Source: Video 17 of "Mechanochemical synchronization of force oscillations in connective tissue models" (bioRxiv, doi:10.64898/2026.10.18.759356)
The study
The authors embed spheroids of fibroblasts in 3D collagen gels, film them for hours, and calculate the forces the cells apply from how the surrounding gel moves.

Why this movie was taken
It compares untreated spheroids of different sizes. Three panels, side by side, show spheroids of primary human breast cancer-associated fibroblasts made from 16000 (left), 32000 (middle) and 64000 (right) cells. The dark body in each panel is the spheroid, in brightfield; the surroundings are collagen gel. The overlaid colours and small arrows are not a fluorescent marker: they show gel displacement between consecutive images, measured by particle image velocimetry. Red is inward-directed, blue outward-directed; scale -1 to 1 µm/min. The grey rim around each spheroid is not explained. Printed clock (read as h:min) 00:00 to 09:58; about 300 distinct frames suggest roughly 2 min steps (not stated for this movie). Scale bar 500 µm.

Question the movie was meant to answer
How does the gel around each spheroid move over time, where around the spheroid does it move, and does this differ with spheroid size?

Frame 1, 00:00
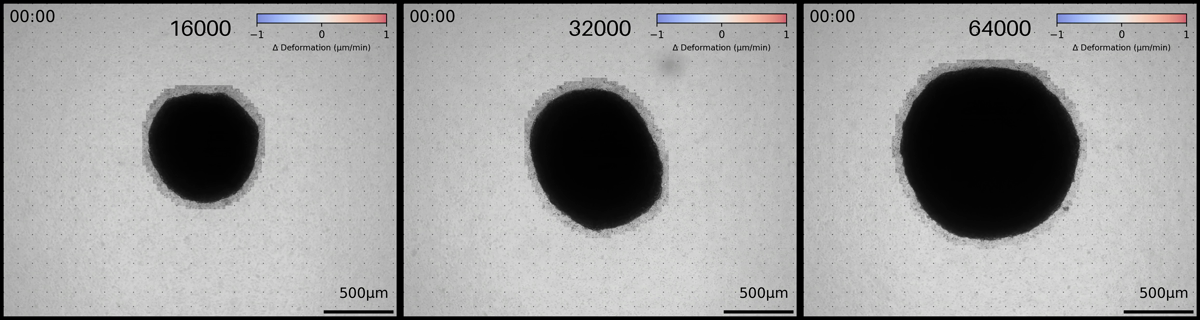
Each spheroid is a compact ball of cancer-associated fibroblasts, contractile cells that remodel tumour stroma, embedded in a network of collagen fibres. In such gels, fibroblasts typically grip collagen through integrins and pull with actomyosin. Because the fibres are linked, pulling at the surface can move gel far beyond the cells' own reach. The movie probes how fast and how far the gel is drawn in, whether evenly around the spheroid, and how this scales with cell number. Rim cells are probably the main pullers, since they touch the collagen directly; cells deeper inside could contribute by contracting the whole ball, and in spheroids this large they may be short of oxygen.

The cells are still gathered into smooth-edged bodies, with no invading strands resolved, so attachment to the gel is probably at an early stage. Diameters are roughly 0.8, 1.0 and 1.3 mm, close to the 1.26-fold step expected per doubling if cells pack equally densely. The 32000 spheroid is elongated, which could make its pull uneven. No gel motion is mapped yet, but a first image has no predecessor for comparison, so this does not show that the cells are relaxed.

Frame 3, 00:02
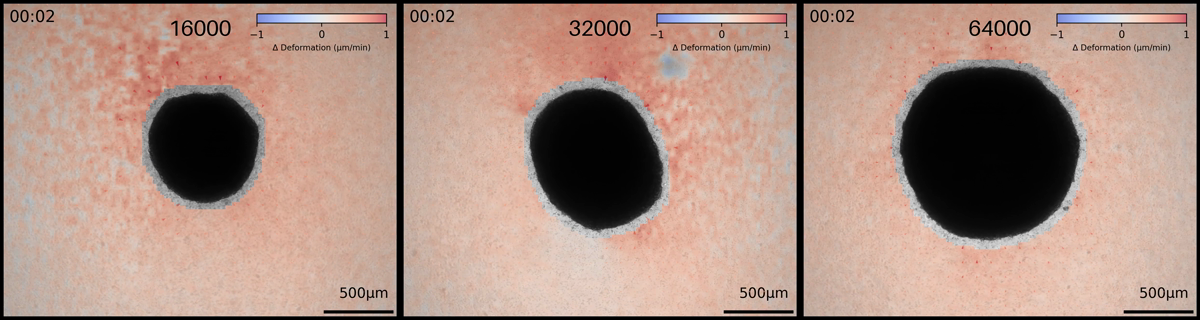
The fibroblasts are probably already gripping collagen and pulling, because gel on nearly every side of all three spheroids moves inward from the first measured steps. Most of it moves at a few tenths of a µm/min, with faster patches. The spheroid outlines do not visibly change, as expected when each step shifts the gel by about a micron. The earlier idea that attachment is at an early stage now looks too cautious: smooth edges show only that invasion has not begun.

Inward motion reaches about a millimetre from the 16000 spheroid, which fits tension carried through linked fibres. Gel still settling or shrinking could add to it.

The fastest side around the 16000 spheroid flips between consecutive measurements, more likely slight sample drift than cells switching sides. A slow sector beside one end of the elongated 32000 spheroid persists, so pull or anchorage may be weaker there. The 64000 spheroid draws gel more evenly but not clearly faster, so no size trend is visible yet.

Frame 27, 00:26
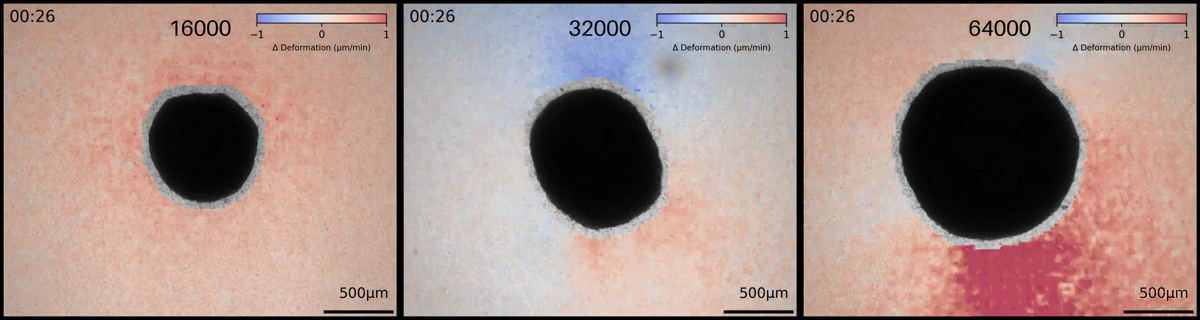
The fibroblasts keep up a steady pull for most of these 24 minutes: gel moves inward around all three spheroids at about 0.3 µm/min, fastest near the rim, as expected if tension enters the network there. At that rate gel travels 7-10 µm, so the outlines still look unchanged. There is no ramp-up or clear ranking by size.

From 00:22 the pull becomes pulsed. A small patch of gel at one flank of the 64000 spheroid is suddenly drawn in fast; by 00:24 the patch has moved along the rim, by 00:26 it saturates the scale a quarter of the way round, and gel it has passed slows or turns slightly outward. A surge that advances along the rim at roughly 0.25 mm/min, with slack behind it, is probably a wave of contraction passing from cell to cell. A sample shift would change all sides at once.

The 32000 spheroid does something similar: fast patches at 00:22-00:24, then outward gel on one side by 00:26, as if cells there had pulled and let go. The 16000 spheroid still draws gel inward steadily on all sides.

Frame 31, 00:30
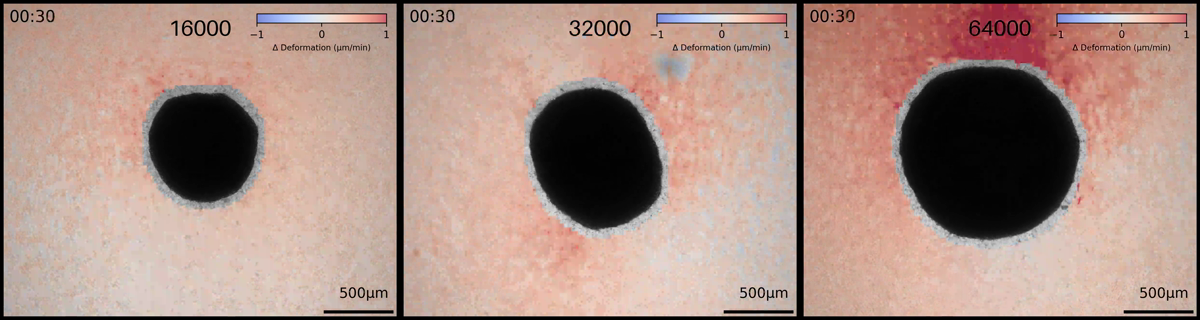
The contraction wave is still passing round the two larger spheroids, and the pull returns behind it. Around the 32000 spheroid the outward motion spreads and fades within a few minutes, and by 00:30 gel moves inward again on most sides. Around the 64000 spheroid the fast patch, which was a quarter of the way round the rim at 00:26, has moved further along by 00:28 and shrunk. By 00:30 gel on the far side is being drawn in at the top of the scale.

The cells have not switched sides; different cells are probably taking their turn, as a signal or a mechanical tug passes to the next neighbours. In theory, cells that contract when stretched are enough to give such travelling pulses (PMC12395394), but this movie does not report what carries the wave.

Gel around the 16000 spheroid keeps moving inward, a little more slowly by the end, so the disturbance is not common to all samples. The saturated speeds mark the crest of a wave and do not show that 64000 cells pull harder all the time. The outlines remain smooth, with no resolved invasion.

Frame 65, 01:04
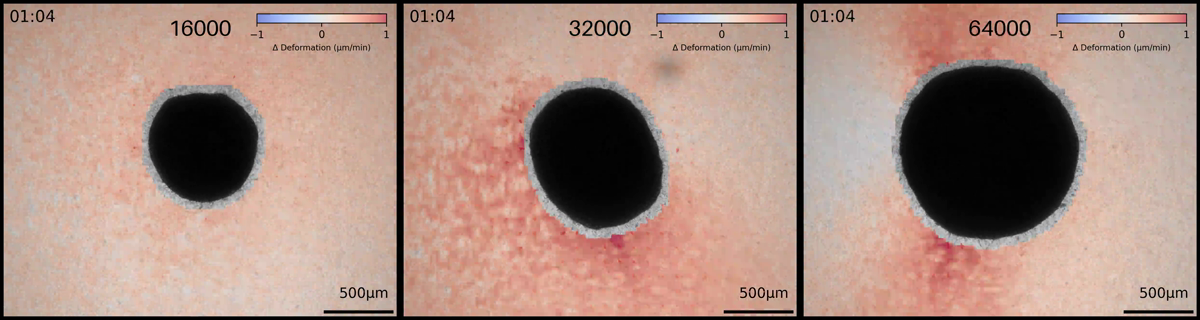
The fibroblasts pull in pulses on top of a steady inward flow. After the wave has gone round the 64000 spheroid, gel is drawn in unusually fast on all sides, averaging about 0.6 µm/min near 00:36, and eases to 0.3 by 00:58. The 32000's gel also quickens, to nearly 0.5 µm/min. The cells probably re-tension the gel after the pulse.

The 16000 spheroid has its first full pulse. Inward flow becomes patchy from 00:40, moves outward on nearly all sides by 00:43-00:46, passes through zero at 00:47 and is fast again by 00:50. Taut collagen recoils outward when the pull drops, so the cells have probably slackened together for a few minutes and then recovered.

At 01:04 the next wave has begun round the 64000 spheroid: gel speeds up at two opposite sides while the flank between them almost stalls, as if two fronts were moving apart from that flank. The 32000's gel dips on one side at 01:02, then quickens along the other. The outlines stay smooth, with no invasion resolved. The larger spheroids draw gel somewhat faster over this half hour.

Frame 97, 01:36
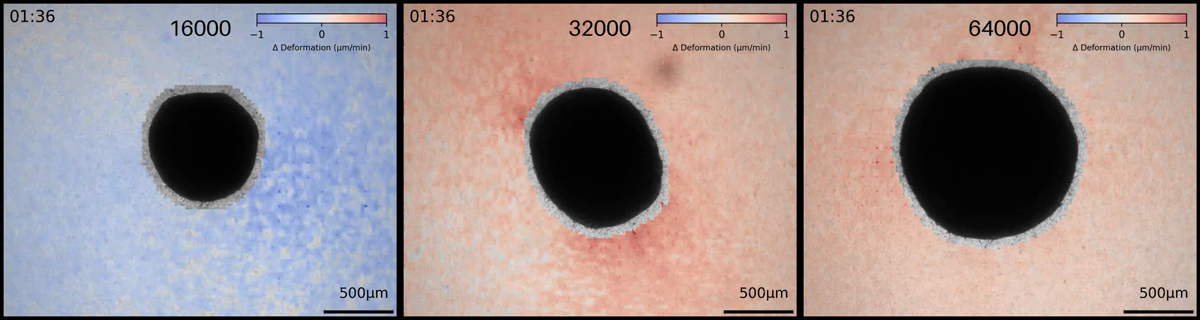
Each spheroid runs its own pulse in this half hour. Around the 64000 spheroid the two fronts travel round the rim and by about 01:13 gel is drawn in fast on nearly all sides, averaging 0.6 µm/min at 01:16, before settling by 01:25.

Around the 32000 spheroid a patch near one end of the long axis is pulled in fast at 01:18. By 01:20 that patch has turned outward, by 01:22 a fast patch has appeared near the other end and the sides between have stalled, and by 01:28 gel moves inward fast all round. Surge, release and recovery follow one another along the rim, so contraction probably passes from one end to the other.

Gel around the 16000 spheroid slows from about 01:25, turns outward on one side at 01:34 and on all sides by 01:36, about 51 minutes after its previous pulse. Recoil after the cells slacken is the likelier cause. Outward motion far from the rim does not argue against it: inward flow also weakens only slightly across the field, as expected where fibres stiffen under load and carry tension far (PMC7192581). The outlines stay smooth.

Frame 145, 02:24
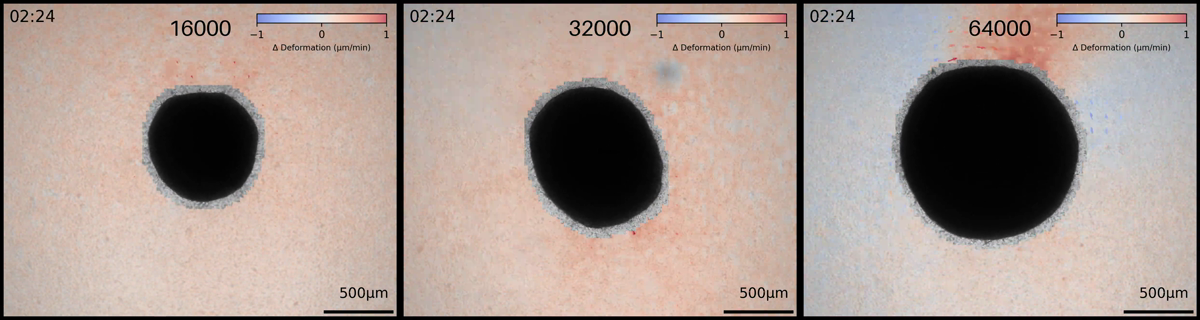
A single contraction wave travels most of the way round the 64000 spheroid in one direction. Gel moves outward in one sector at 01:40, and that slack sector advances steadily along the rim, with a patch of fast inward flow just ahead of it at 01:44-01:46, until it has covered about three quarters of the circumference by 01:52. That is roughly 3 mm in 12 minutes, or 0.25 mm/min. Behind it, gel is drawn in fast all round by 02:00. Ordered travel like this fits signalling or tugging between neighbouring cells far better than local gel slip. Another wave starts at 02:19-02:24, when inward flow survives in only one sector.

The 32000 spheroid pulses once: flow collapses from 02:00, gel moves outward over the field by about 02:03, and is drawn in fast on all sides by 02:08, averaging nearly 0.6 µm/min. The fast return suggests the cells pull the slackened gel taut again.

The 16000 spheroid has recovered by 01:44 and then draws gel in evenly, ever more slowly, from about 0.4 to 0.2 µm/min. Each spheroid thus keeps its own timing. The outlines remain smooth.

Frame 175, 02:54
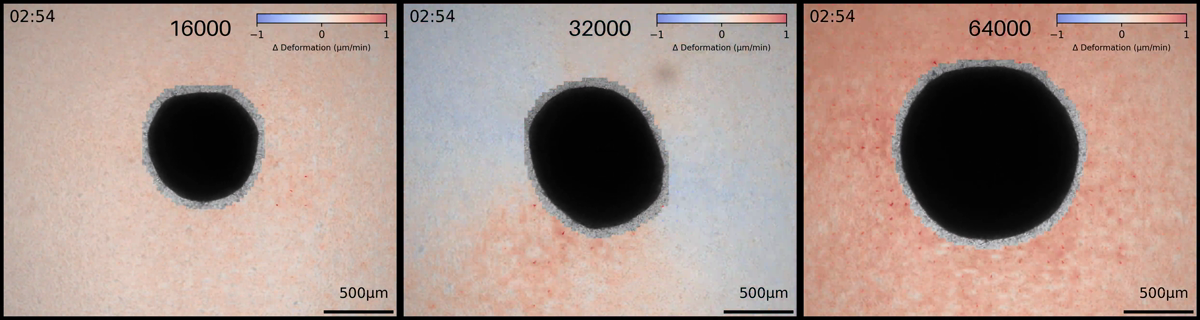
The fibroblasts of the 16000 spheroid pulse again: gel moves outward across the whole field from 02:32 to 02:36, is inward by 02:39 and fast by 02:44, then eases. It is their third pulse, 58 minutes after the second, and has the same form: an abrupt release, a strong re-tensioning, then a slow decline in flow. Such a repeated shape is hard to get from random focus or position errors and points to a contractile cycle.

The 64000 spheroid is cycling faster. Its gel surges inward on all sides by 02:29, then a new wave begins near 02:40: flow is lost or reversed sector by sector until at 02:44 only one sector still moves inward. That is the same sector that held out at 02:24, because both waves start on the opposite side and reach it last. Fast flow has returned all round by 02:54.

The 32000's gel flows evenly inward until 02:49, then slows; by 02:54 it is weakly outward except in one sector, probably the start of a pulse. Averaged over the half hour, gel moves in faster around the two larger spheroids, about 0.2-0.3 µm/min against 0.14 for the 16000.

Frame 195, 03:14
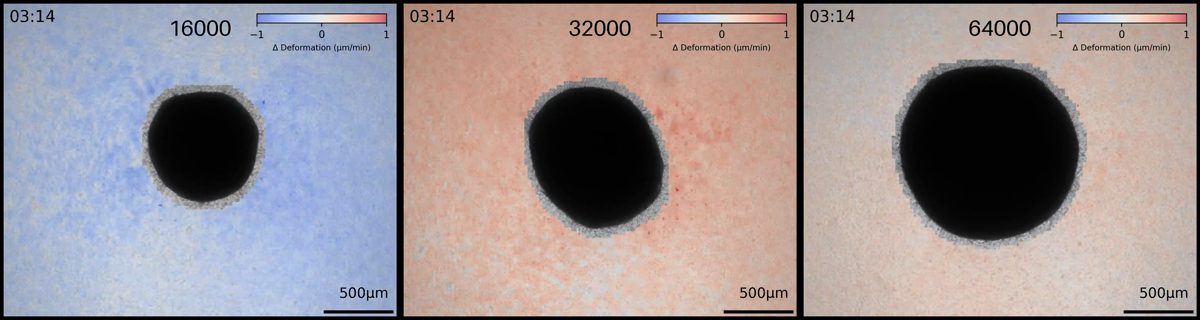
The fibroblasts of the 32000 spheroid complete a full pulse. At 02:55-02:57 patches of fast inward flow shift along the rim, ending in one sector that saturates the scale while gel on the other sides already moves outward. By 02:58-03:00 the outward motion covers nearly the whole field, and by 03:04 gel is drawn in fast on all sides at about 0.5 µm/min. A short surge that runs ahead of the release suggests that each group of cells contracts briefly before it slackens. Seen at one instant, this gives an uneven pattern that could be mistaken for a sideways shift.

The 64000 spheroid rests between waves: its gel eases to slow, mostly inward flow of about 0.2 µm/min by 03:01 and stays there.

Gel around the 16000 spheroid keeps moving inward until 03:07, stalls at 03:11 and flows outward across the field at 03:14, its fourth pulse. The intervals so far, about 50, 60 and 40 minutes, are irregular, as expected of cells that recover and fire again rather than of a strict clock. The outlines remain smooth.

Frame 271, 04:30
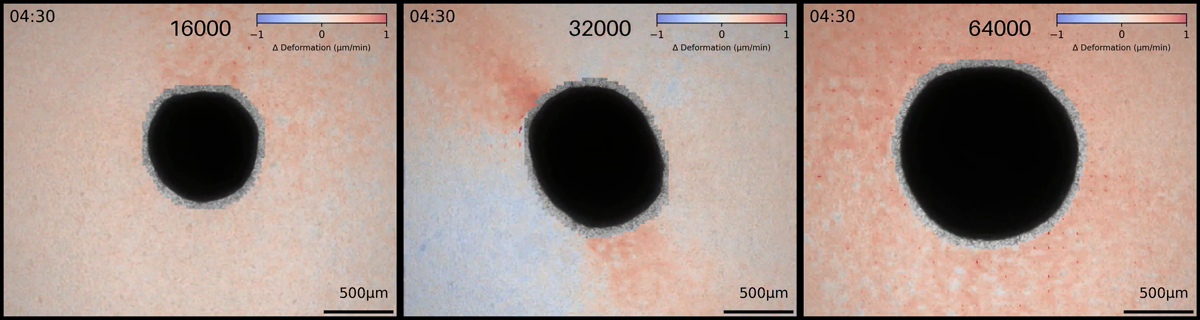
The contractile pulses become more frequent around every spheroid. The 16000's gel moves outward at about 03:15, 03:48 and 04:12, so its interval has fallen to 33 and then 24 minutes. The 32000's does so at 03:32 and 04:06, 34 minutes apart. Around the 64000 spheroid, waves pass at about 03:22, 03:49, 04:08 and 04:25, the last two only 17-19 minutes apart. Between pulses gel still moves inward at a few tenths of a µm/min, so tension builds overall although each release gives some back.

In the 64000 the wave takes several minutes to cross, so at 04:05 gel is outward on one side and saturates inward opposite; four minutes later the two sides have exchanged roles. Displacement running along the rim between them fits gel being pulled toward the contracting side. Around the smaller spheroids, nearly all sides release within two or three minutes.

At 04:30 the 32000 draws gel mainly near the ends of its long axis, the opening of another pulse. Net inward travel near the rims is by now roughly 60-90 µm, yet the outlines have not shrunk, so collagen is probably compacting against them.

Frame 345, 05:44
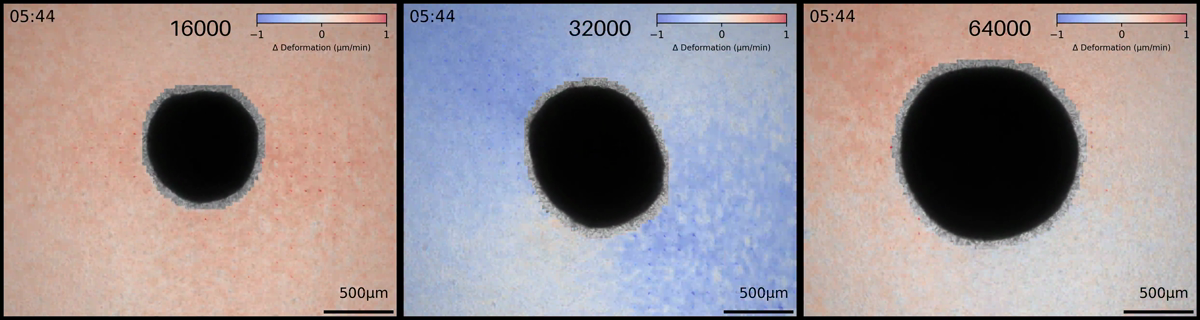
All three spheroids now pulse repeatedly, each at its own pace. At 04:31 outward motion starts on one side of the 32000 spheroid and within two minutes fills its field, the strongest release so far, while its neighbours keep drawing gel in. Further releases follow at about 04:59, 05:13, 05:29 and 05:44, so its interval drops from 26 minutes to about 15. The 16000 reverses strongly at 04:46, 05:11 and 05:32, some 21-25 minutes apart. The 64000 is crossed by waves at about 04:43, 04:57, 05:12, 05:26 and 05:42, roughly every 15 minutes. Larger spheroids therefore pulse more often.

In the 64000 different sides are in different phases, so the reversal never becomes deep all round; in the 16000 the whole rim releases almost together. A contraction wave needs longer to cross the larger surface.

Between pulses, for example at 05:19, gel flows inward on all sides of all three at similar speeds. At 04:55 the 32000's surge does not line up with its long axis, so where a pulse starts is not fixed by shape. Net inward flow has fallen to 0.1-0.2 µm/min as the releases become frequent.

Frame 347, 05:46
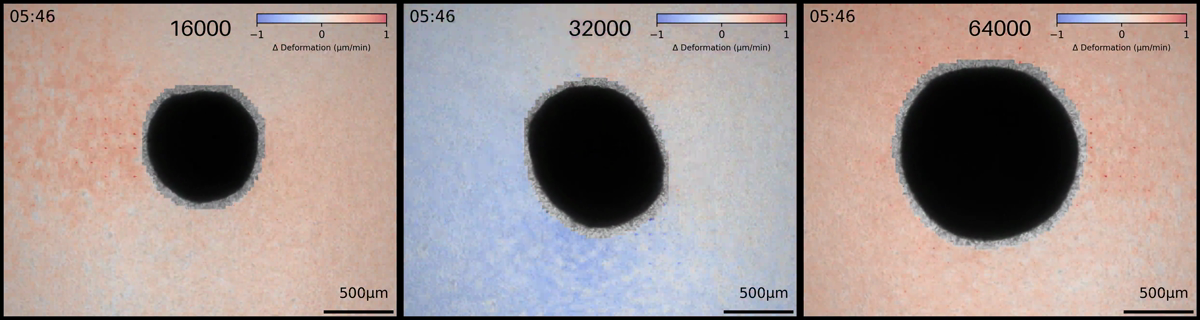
The fibroblasts around the 32000 spheroid are finishing a pulse. Outward gel motion covers the whole field at 05:45, strongest along one flank, but by 05:46 it has nearly stopped on the opposite side, with a hint of inward flow near the rim. That side was among the first to release, so recovery probably follows the same path round the rim. At a few tenths of a µm/min, a release of this length returns only about a micron of gel, small beside the tens of microns that hours of pulling could have drawn in: the cells loosen the gel briefly without losing their grip. At 05:44 the motion was fastest off the two ends of the long axis, but that alignment is gone a minute later, as expected of a moving front.

The other spheroids are between pulses and keep drawing gel inward. The 64000's slow sector, left by the wave just before, fills in until inward flow surrounds it. Around the 16000 the faster side switches within two minutes, a small difference that sideways drift could also give.

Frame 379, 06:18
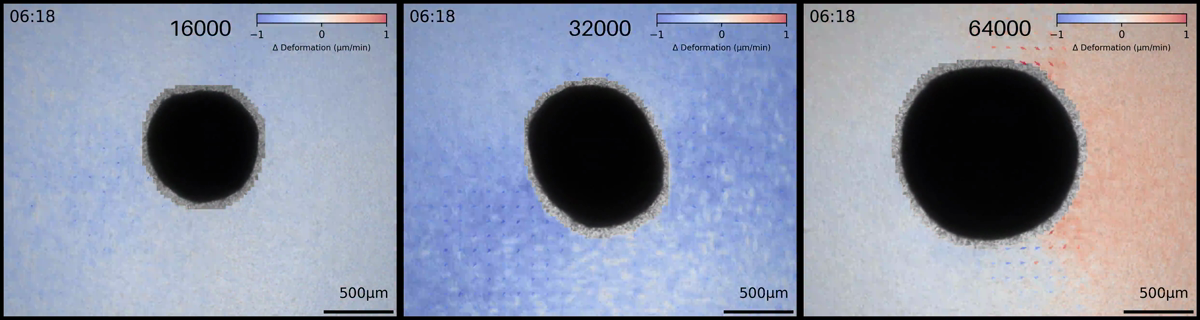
The fibroblasts keep pulsing, and the 32000 and 64000 spheroids now do so about every 10-20 minutes. After recovering on all sides by 05:51, the 32000 releases again at about 05:59 and 06:18. The 64000 is crossed by waves at about 05:56 and 06:10, and the 16000 releases at about 05:54 and 06:16. At 06:02 all three are between pulses and draw gel inward at broadly similar speeds.

The two smaller spheroids are both outward at 06:18, but only by overlap: the 16000's release began at 06:14 and is already fading, while the 32000's is at its peak. The 64000 shows a wave in transit, with inward flow on one side, a stall opposite and displacement running along the rim between them.

At 06:13, just before the 16000's release, its gel moves inward in two opposite sectors and outward or hardly at all between them. A short contraction that starts at some places on the rim pulls in the gel there while neighbouring parts have already slackened, which gives this pattern. The outlines stay smooth.

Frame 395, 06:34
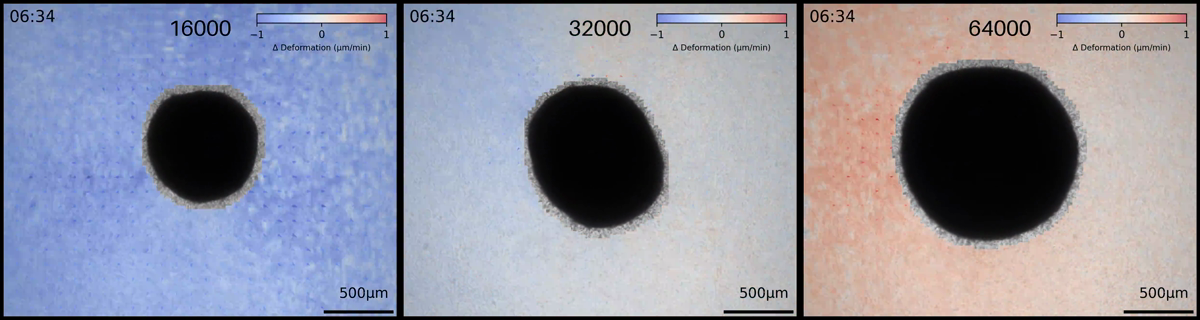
The fibroblasts recover from one pulse and start the next within these 16 minutes. At 06:23 and 06:26 gel is drawn in on every side of all three spheroids at similar speeds. The 32000 then releases from 06:31 to 06:34, about 15 minutes after its last pulse, and is already nearly still by 06:34. A shallow wave passes the 64000 at about 06:31, 11 minutes after its last, and by 06:34 its gel flows inward all round, faster on one flank.

The 16000 shows the start of a pulse clearly. At 06:30-06:31 fast inward flow appears in a few sectors and shifts round the rim; at 06:32 half the field has turned outward while the other half is still drawn in; by 06:34 gel moves outward everywhere at nearly 0.6 µm/min. Brief surge, abrupt release: the same order preceded the 06:16 pulse, 18 minutes earlier. The contraction probably spreads across this spheroid in two to three minutes, so the whole rim lets go almost together.

The neighbours peak at different times, so a disturbance common to all samples is unlikely. The outlines stay smooth.

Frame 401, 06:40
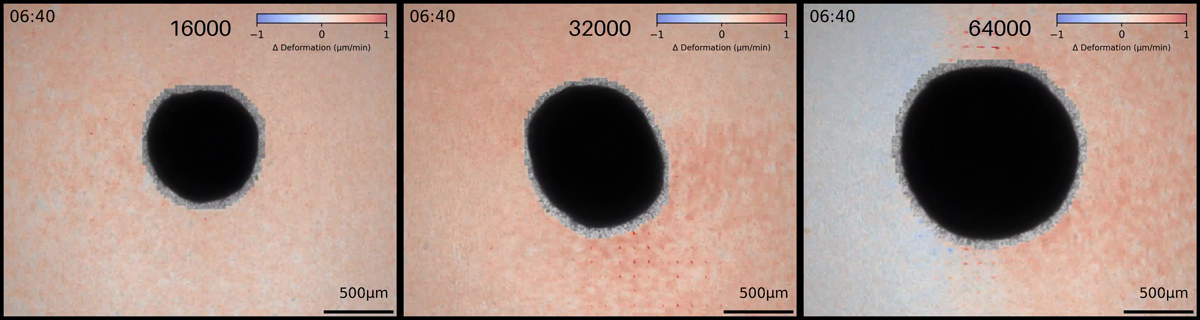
The fibroblasts around the 16000 spheroid re-tension the gel after their release. Outward motion weakens step by step, passes through zero at 06:38 and becomes even inward flow by 06:40. The onset took about three minutes and the return takes longer, so the pulse is lopsided: tension drops fast and is rebuilt slowly, as expected if a brief contraction ends abruptly and actomyosin then has to build up again. About 2 µm of gel was given back near the rim.

The 32000's gel turns inward by 06:36, two to three minutes sooner, because its pulse began earlier and is shorter; it is now faster on one side.

The 64000 spheroid draws gel in from all sides, then by 06:40 one flank stalls or moves weakly outward while the opposite one flows inward, with displacement running along the rim between them. Its next wave is probably under way, with one flank released before the other. In a large spheroid, the sides can thus cancel each other's effect in the average.

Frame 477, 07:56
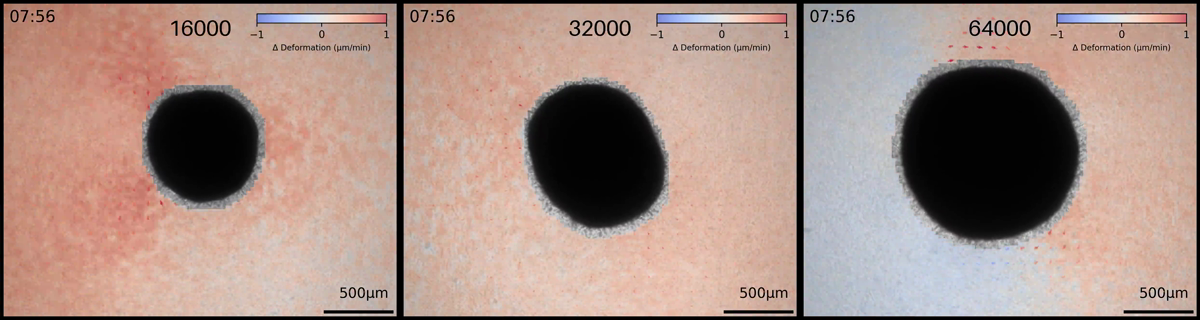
The pulses settle into steady rhythms that differ with size. Over these 76 minutes the 16000 spheroid releases three times, at about 06:54, 07:15 and 07:38, every 21-23 minutes. The 32000 releases six times, from 06:50 to 07:52, every 12-13 minutes, and the 64000 is crossed by seven waves, every 10-12 minutes. Between releases gel moves inward; at 07:31 it does so around all three at similar speeds.

The form of the pulse differs too. In the 16000 all sides move outward together at up to 0.6 µm/min for about five minutes. In the 32000 the release is shorter and weaker. In the 64000 one flank is outward while the other is drawn in, and the two exchange within minutes, so the faster side seen at 07:18, 07:43 and 07:56 is simply where the wave stands at that moment.

If a wave must cross the rim before the next can start, large spheroids should pulse slowly. They pulse faster, so they probably have more sites where a pulse can begin, or recover sooner. The net inward flow is now similar, 0.12-0.16 µm/min. The outlines stay smooth.

